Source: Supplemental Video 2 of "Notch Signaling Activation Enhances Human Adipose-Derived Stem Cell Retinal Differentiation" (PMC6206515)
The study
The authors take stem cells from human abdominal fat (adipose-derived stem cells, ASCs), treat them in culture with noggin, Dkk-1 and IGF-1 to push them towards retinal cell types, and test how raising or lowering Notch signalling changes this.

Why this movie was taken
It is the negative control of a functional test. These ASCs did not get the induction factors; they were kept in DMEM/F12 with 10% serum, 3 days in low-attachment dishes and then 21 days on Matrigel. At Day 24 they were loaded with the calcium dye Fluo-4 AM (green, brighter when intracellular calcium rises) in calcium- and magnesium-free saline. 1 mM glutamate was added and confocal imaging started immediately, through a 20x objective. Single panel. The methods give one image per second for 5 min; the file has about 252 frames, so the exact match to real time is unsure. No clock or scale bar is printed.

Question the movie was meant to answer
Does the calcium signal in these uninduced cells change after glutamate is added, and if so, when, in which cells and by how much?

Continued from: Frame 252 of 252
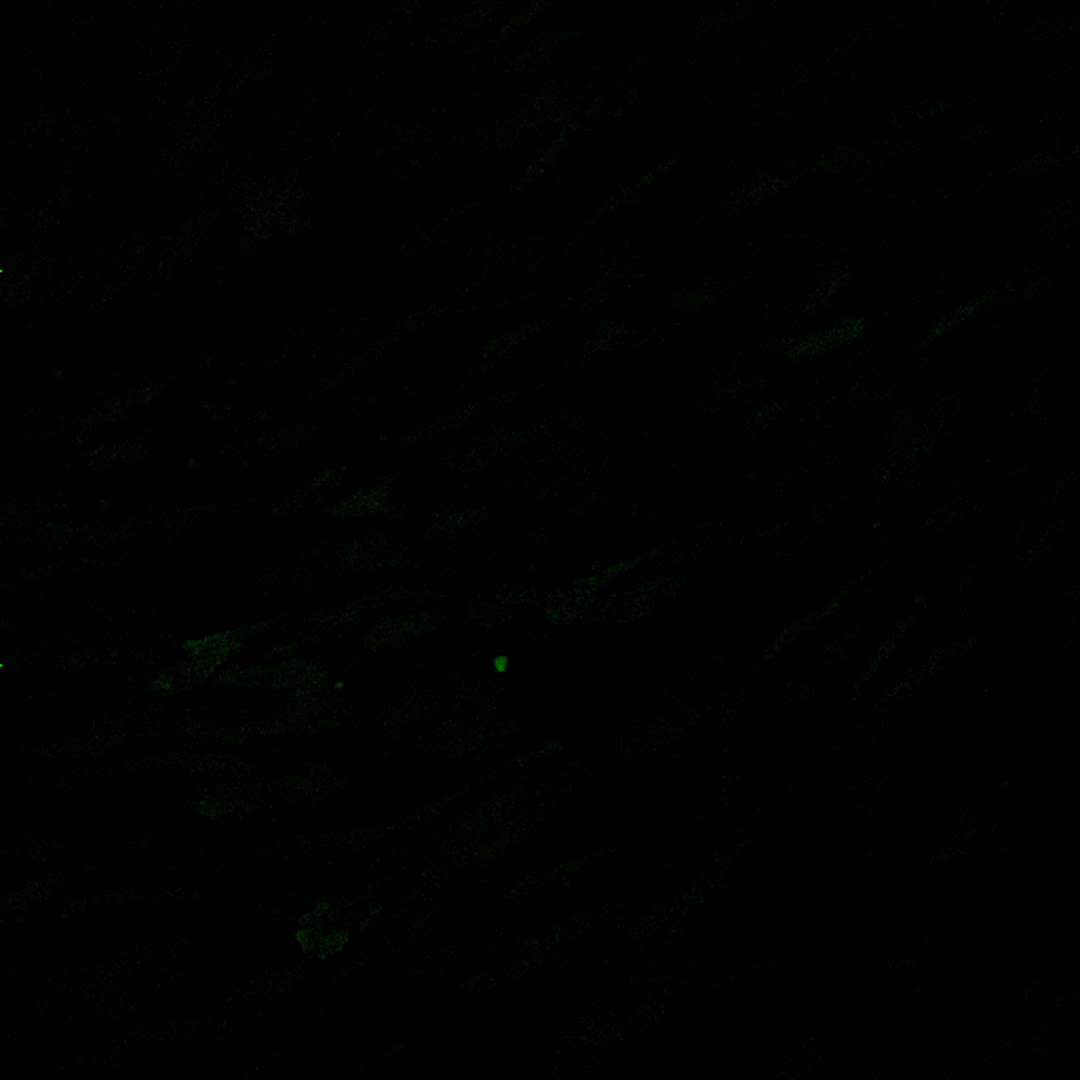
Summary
These uninduced ASCs form an aligned, fibroblast-like layer. Fluo-4 reports cytosolic calcium, normally kept low by pumps in the reticulum and plasma membrane. No many-fold rise appeared until frame 89 (roughly 89 s, if frames are one second apart); small mixed changes in quiet cells from about 78 look like a slight focus shift. Cells then rose at the upper right edge, upper left corner and upper border; the polygonal cell filled from its upper right arm at 95–98. A lower right spindle cell rose at 96–100, on the opposite side of the field, so no single front explains the order. Most onsets fell between 89 and 108; a few came at 115–118 and 132–142. Each response was a single prolonged rise, except one two-step rise at the upper border that may be two cells. Most were back at or near rest by about 200; the first responder took until about 233.

With no calcium added outside, release from the reticulum, probably through IP3 receptors, is the likeliest source, with pumps later clearing it.

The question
Largely answered for when, where and roughly how much. About twenty of the many cells in view responded. Displayed brightness rose more than tenfold in the polygonal cell and several others, about fourfold in the small compact cell and twofold in the weakest; these values are uncalibrated. Most cells show no clear response. The compact and polygonal cells end near their starting levels.

The movie cannot show that glutamate caused the rises, because it has no pre-addition baseline or saline-only control. Adipose stromal cells also oscillate spontaneously (PMC5397732), and basal activity differs between donors (PMC10847780). The paper's induction-group movie also starts late, from about frame 32 with a median near 54, but involves most cells. Delay alone therefore does not separate the groups; the share of responding cells and the earlier start do. Glutamate-gated channels are not excluded here, since calcium-free saline limits influx.

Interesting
First, some late rises travel from the side of an active cell: the polygonal cell's upper-left neighbour, and the compact cell's partner, which fills from the left-edge cell's tip. IP3 through gap junctions or released ATP could recruit them; ATP is known to release stores in these cells without external calcium (PMC6298923). Independent delays also fit. Confidence is low to moderate. Gap-junction blockers, apyrase and single-cell stimulation would separate these.

Second, calcium crosses the polygonal cell as a wave, with a rounded peak over its putative nucleus. Regenerative store release fits well (fairly confident). The nuclear peak may reflect calcium entry, thickness or dye behaviour, since dyes can fluoresce differently in the nucleus (PMC8467696). IP3-receptor block, a nuclear stain and a nucleus-targeted ratiometric sensor would test this.

Third, duration varies independently of onset: the upper left corner cell halves within about thirty frames, the first responder only after more than eighty. Quiet cells stay nearly level meanwhile, so this is mainly clearance. Partly emptied stores, receptor desensitisation or slow pumping could explain the lack of a second spike. Restoring external calcium, imaging reticulum calcium and recording longer with repeated agonist pulses would help.

